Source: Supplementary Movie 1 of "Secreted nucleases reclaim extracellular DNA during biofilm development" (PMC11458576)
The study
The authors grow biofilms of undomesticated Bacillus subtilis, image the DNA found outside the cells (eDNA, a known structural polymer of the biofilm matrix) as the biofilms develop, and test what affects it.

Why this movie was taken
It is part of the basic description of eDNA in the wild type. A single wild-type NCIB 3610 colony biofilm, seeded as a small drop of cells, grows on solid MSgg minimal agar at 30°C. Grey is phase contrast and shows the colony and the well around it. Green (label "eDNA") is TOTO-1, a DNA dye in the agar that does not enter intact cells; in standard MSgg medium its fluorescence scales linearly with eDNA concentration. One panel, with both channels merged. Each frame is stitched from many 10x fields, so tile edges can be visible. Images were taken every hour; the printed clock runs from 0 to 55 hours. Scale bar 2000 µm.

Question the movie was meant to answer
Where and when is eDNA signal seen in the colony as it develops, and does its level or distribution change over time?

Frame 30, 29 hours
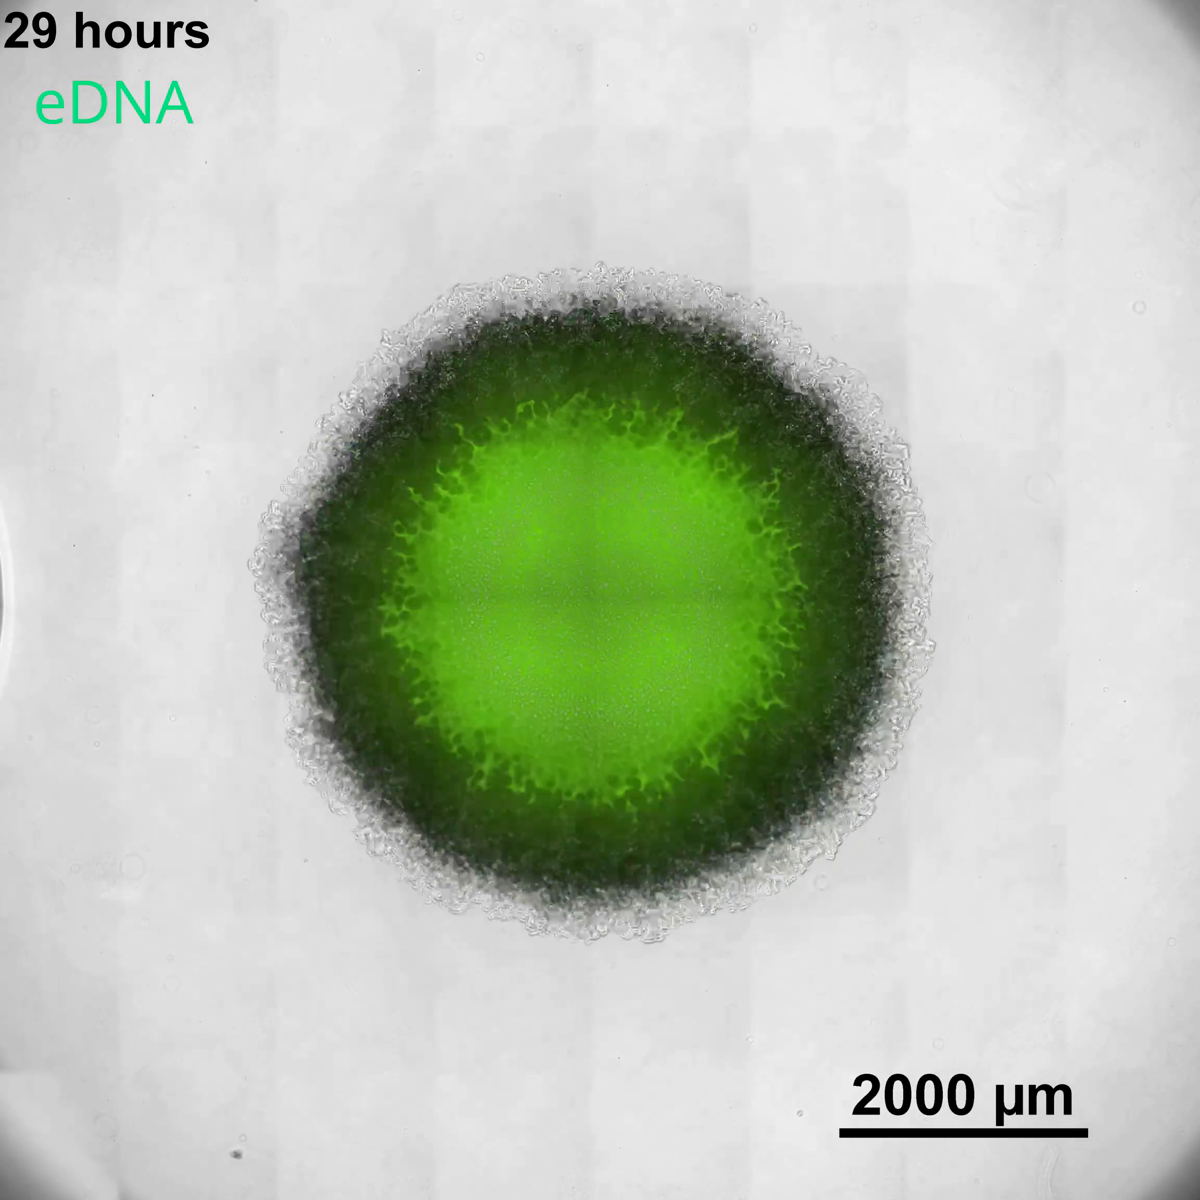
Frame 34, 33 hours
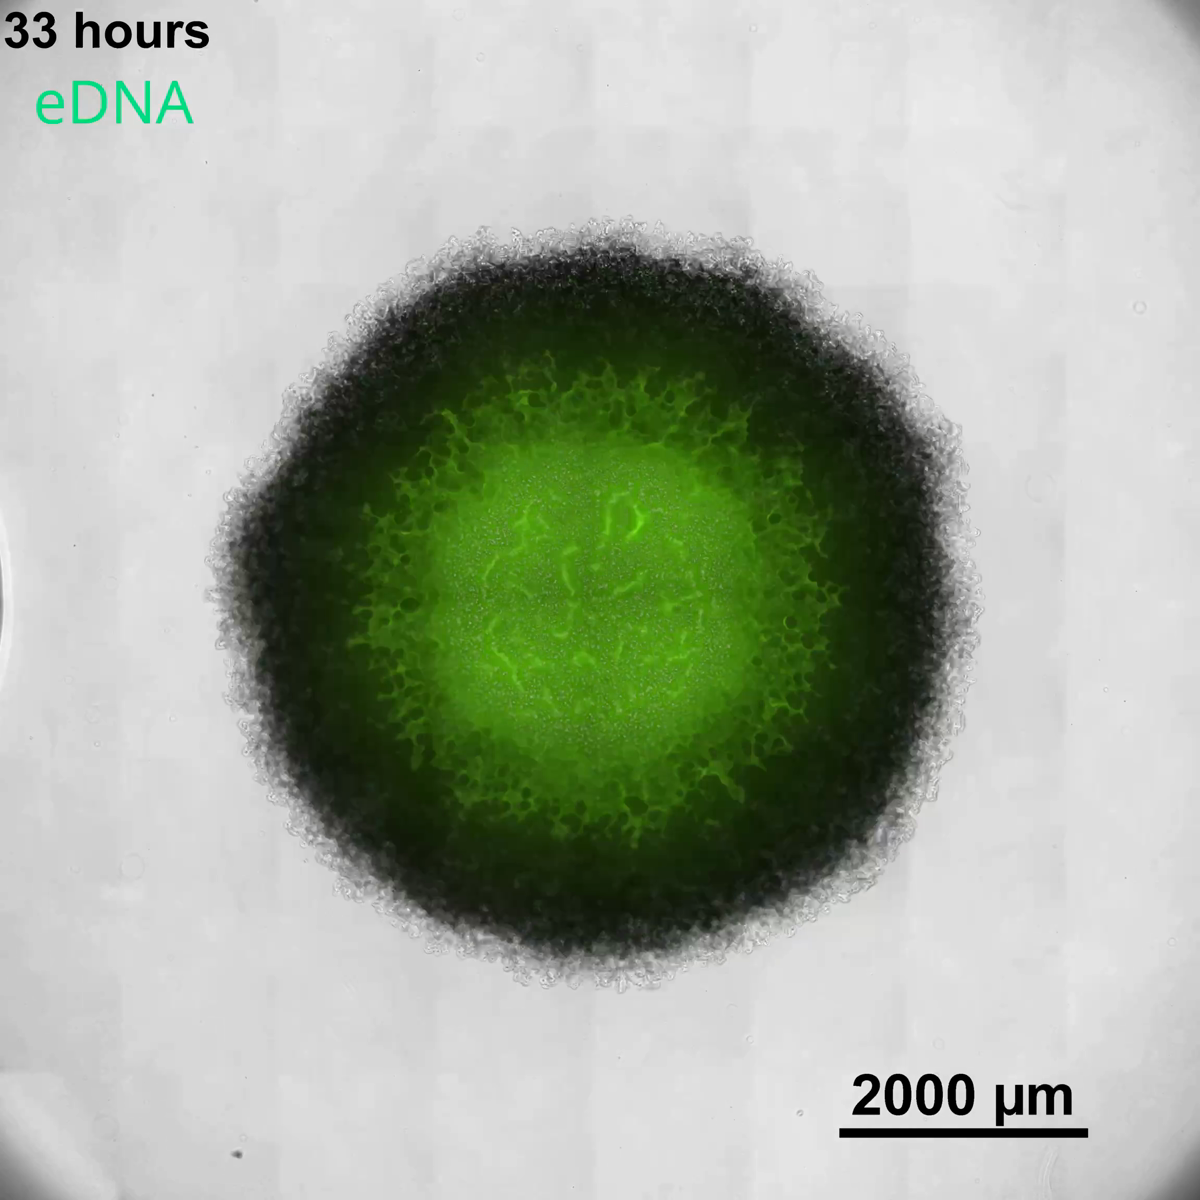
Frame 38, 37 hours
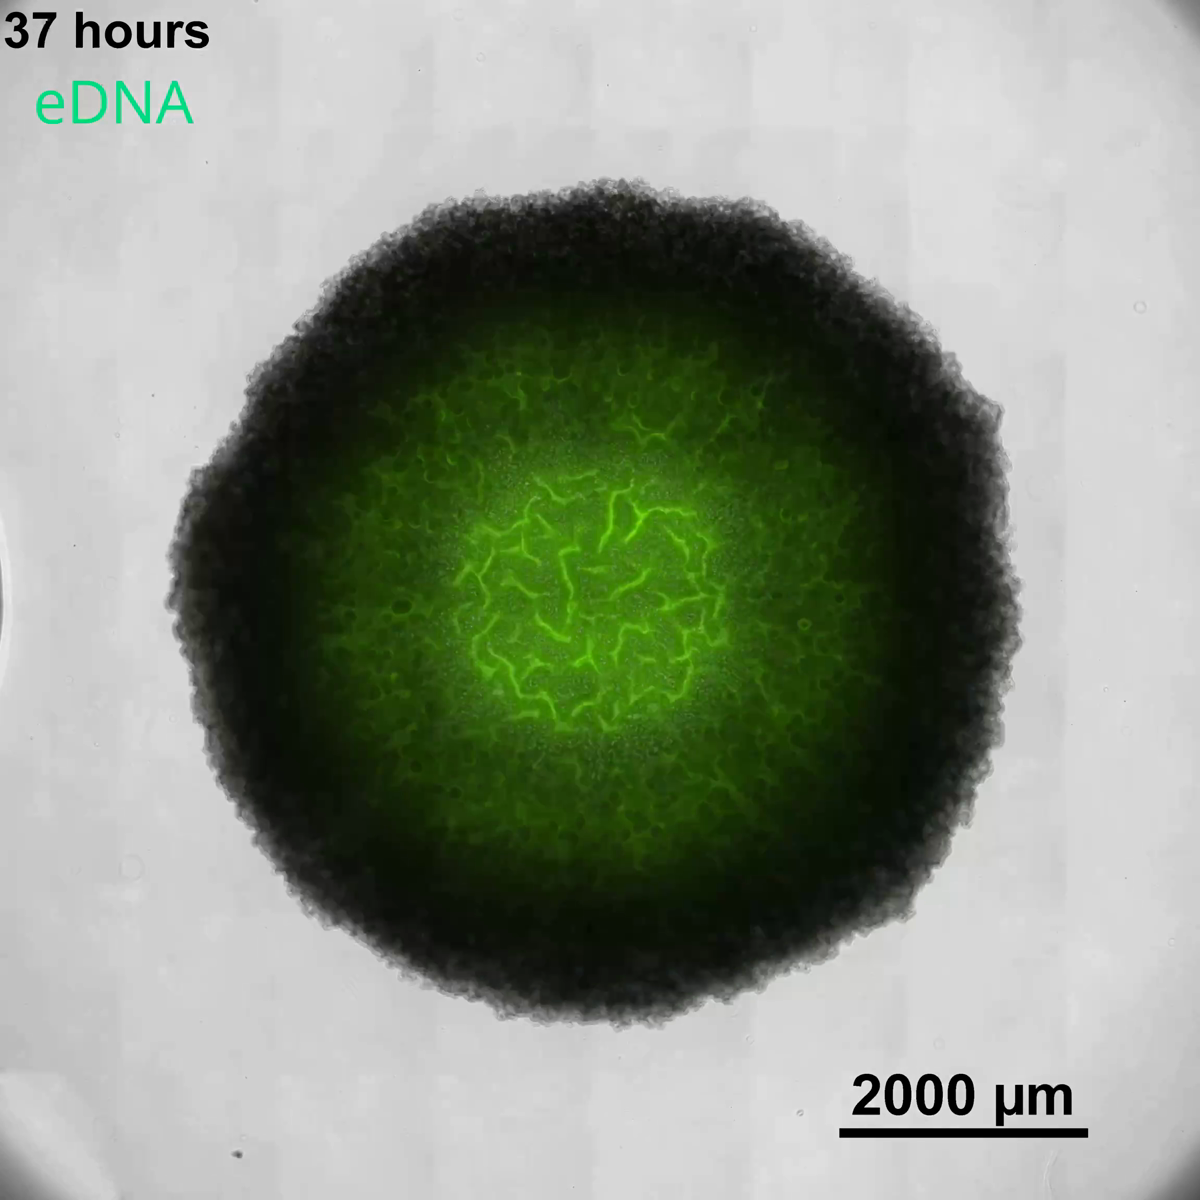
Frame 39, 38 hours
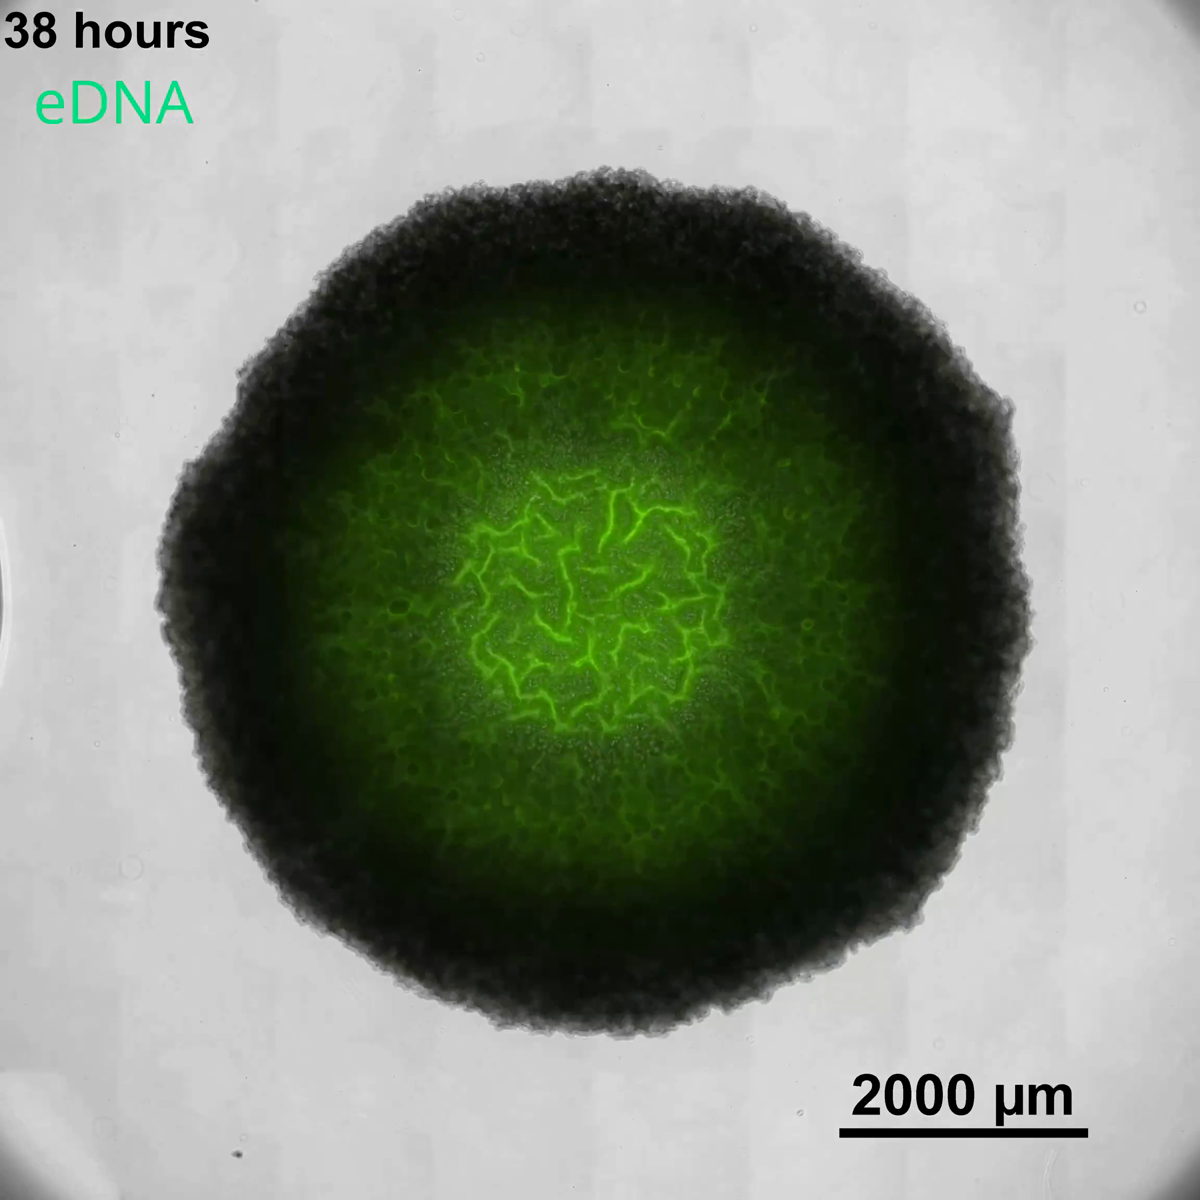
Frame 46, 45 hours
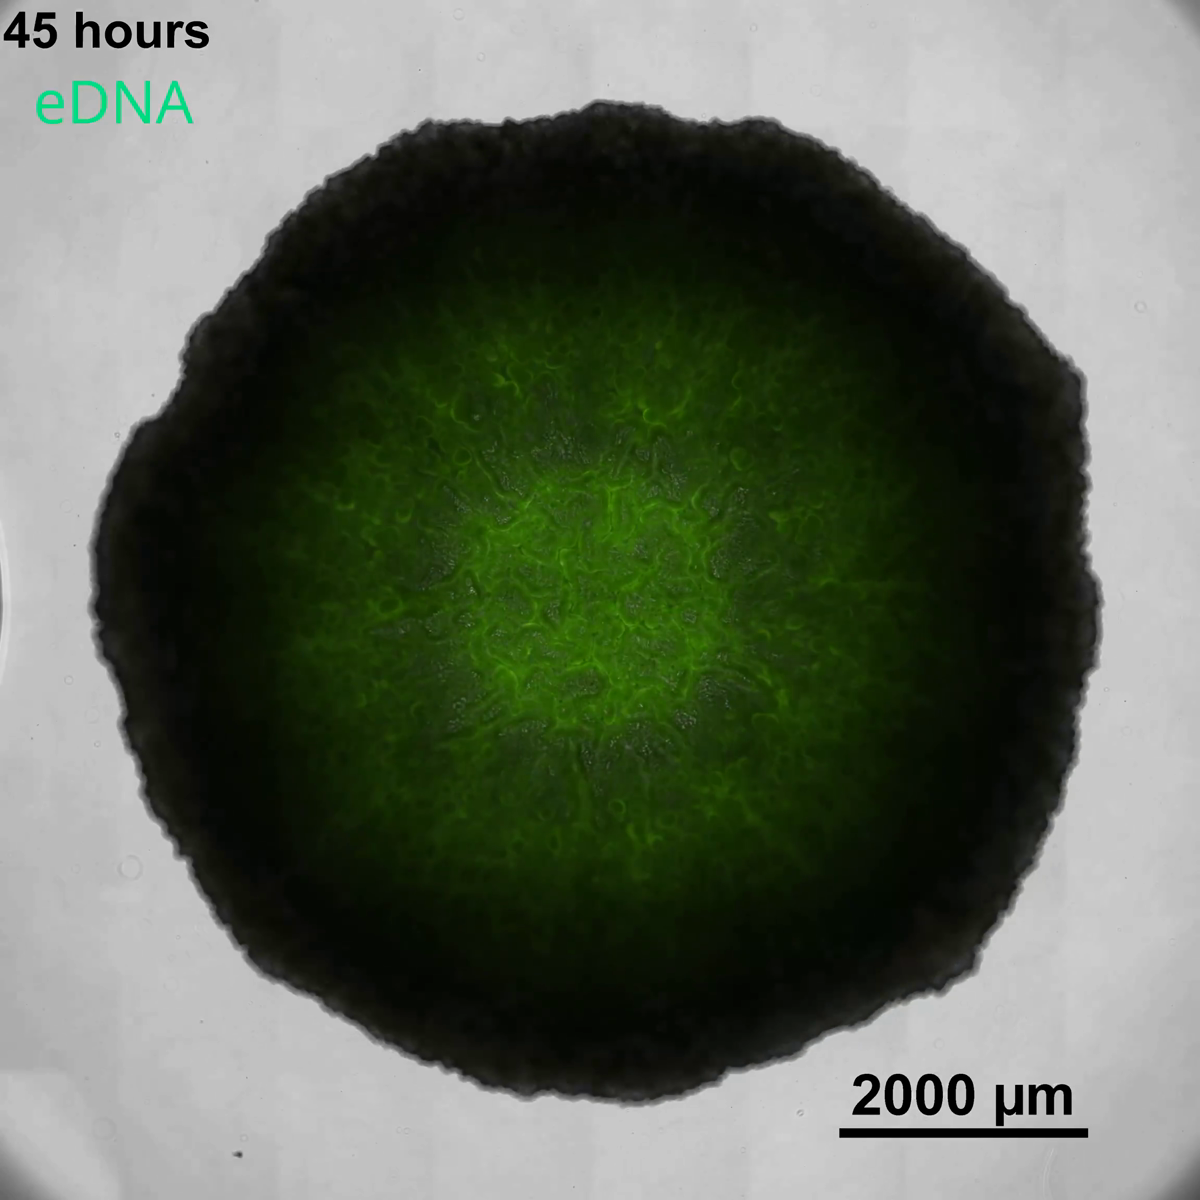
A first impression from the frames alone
A fixed, connected eDNA network appears in the oldest film after the main eDNA pulse has fallen. Frames show: thin curved strands are faint at 31 h, distinct by 33 h, and joined into a labyrinth filling a zone about 2 mm wide by 37-39 h. They lengthen and brighten in place while the film between them dims, and many follow an arc near the old drop edge. Inference: this is a second, structured phase of eDNA organisation, probably along the first buckling folds, rather than a remnant of the diffuse pool. Dye may gather in folds or fluid-filled spaces, cells may die there, or folded film may simply be thicker.

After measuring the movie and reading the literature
Glowing DNA threads mark one colony's oldest part
In one filmed bacterial colony, as the first flood of DNA outside the cells fades, DNA-dye threads appear in the oldest part, stay in place, and are gone within about a day; they probably mark lines where the film starts to fold, but this was not tested.

What cannot be tested comes first: this is one colony, with no height map, cell reporter or death marker, so the cause of the pattern is open.

A Bacillus subtilis colony floods its matrix with DNA and then removes most of it. Here the removal does not leave an even glow in the founding zone. From 30-31 h threads emerge there. At 31 h the pattern already resembles its 38 h form (0.30; rotation null at most 0.06) and by 37 h it matches at 0.96. Detected length grows from none at 30 h to 2240 px, about 18 mm, at 38 h, and the threads move by no more than about 4 µm. From 31 to 35 h 27 of 27 threads brighten in green, while rotated copies of the pattern do not change. Cover is highest on the edge of the drop that seeded the colony, in 4 of 4 quadrants. At 52 and 55 h all 27 sites are darker than their surroundings.

Several measurements trim the first reading. The threads are about 26 pieces, the largest 19% of their area, not one network. Brightening is small and short: from 35 to 38 h only 4 of 27 still rise, and no thread regains its 28 h level. The zone mean stays flat, then falls, so a second wave of DNA is not supported. Whether neighbouring film loses signal at 31-35 h depends on the estimate: 0 of 27 neighbourhoods rise in green, 23 of 27 rise slightly in green minus blue. A second band of threads lies just outside the drop edge.

The best reading, by inference, is early folds or ridges pressed into the agar, with stained material thicker or more concentrated there. This strain indents agar beneath its founding ring (PMC9486643). The main rival is cell death along lines that later wrinkle, as summarised in PMC5863959, the nearest paper I opened; the original was not available. Both may hold. The late inversion counts against stable folds alone.

The source paper pictures the threads in Fig 1c at 35 and 40 h, but the text read describes only a global pulse, and Figs 2-4 and the supplementary pages viewed do not resolve them. What is left as new is narrow: DNA-dye threads in one colony that arise during the decline, favour the old drop edge, and vanish. The deciding test is TOTO-1 with a cell reporter and height mapping at 28-40 h, in several colonies; a flat DNA/cell ratio would make the threads purely geometric.

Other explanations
1. Local cell death along lines that precede wrinkles, exposing DNA (about 0.30 as the main signal source; compatible with folds). For: PMC5863959 summarises a colony-wide death pattern at the agar face, from the smooth 24-48 h stage, foreshadowing wrinkles; strands do gain signal, 27 of 27. Against: gain is small (+8.5 of about 144 levels) and lasts only about 31-35 h; zone mean flat. Untested: no death marker.

2. Dye or eDNA gathered in fluid channels under folds (about 0.10). For: such channels are cited in PMC5863959. Against: nothing specific. Untested.

3. Pure remnant, with neighbours degraded faster (about 0.08). For: from 35 to 38 h strands fall in 23 of 27 and neighbours fall faster in 27 of 27; against the 28 h level no strand gains. Against: 27 of 27 rise at 31-35 h.

4. Imaging artefact (below 0.03): stitching, drift, gain or bleaching. Rotated masks show no change, background falls, no motion; the paper's double-exposure half matched its control. Focus or lift-off cannot be excluded as a modifier of brightness.

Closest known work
Nearest opened: PMC5863959, a model paper summarising Asally 2012. Same: B. subtilis colony, 24-48 h, patterned lines at the agar face before wrinkles. Differs: cell death, not eDNA decline; no drop edge in passages read. Asally 2012 itself (PMC3503208) was not available, so its images were not compared.

PMC9486643 (opened): same strain, agar indentations under the coffee ring; no eDNA dye.

PMC7227074 (opened): TOTO-1 eDNA in B. subtilis SBE1, high at 12 h, reduced after 24 h, colocalised with exopolysaccharide at 48 h; no colony-scale strands in passages read.

PMC12934947 (opened): wrinkles from swelling and elasticity; no eDNA in passages read.

PMC13343845 (opened): death and wrinkles associated in the outer zone; no eDNA pattern in passages read.

PMC13524836 (opened): not a match. PMC6453567, PMC9208754: abstracts only. PMC4213440 not available.

Left as new: TOTO-1 strands that appear during the eDNA decline, favour the old drop edge, then fade and invert, in one colony.

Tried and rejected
Second rise of eDNA in the zone: not seen. One connected network: rejected except at very low thresholds. Early phase texture as template: -0.10 to 0.07, rejected. Blue channel as thickness map: anticorrelated with G-B (-0.5 to -0.7 at 20-29 h) with blocky dark flanks, so not independent; not used. Neighbour loss as proof of redistribution: fails in G-B, where 23 of 27 neighbourhoods rise. First statistics with a wrong centre redone.

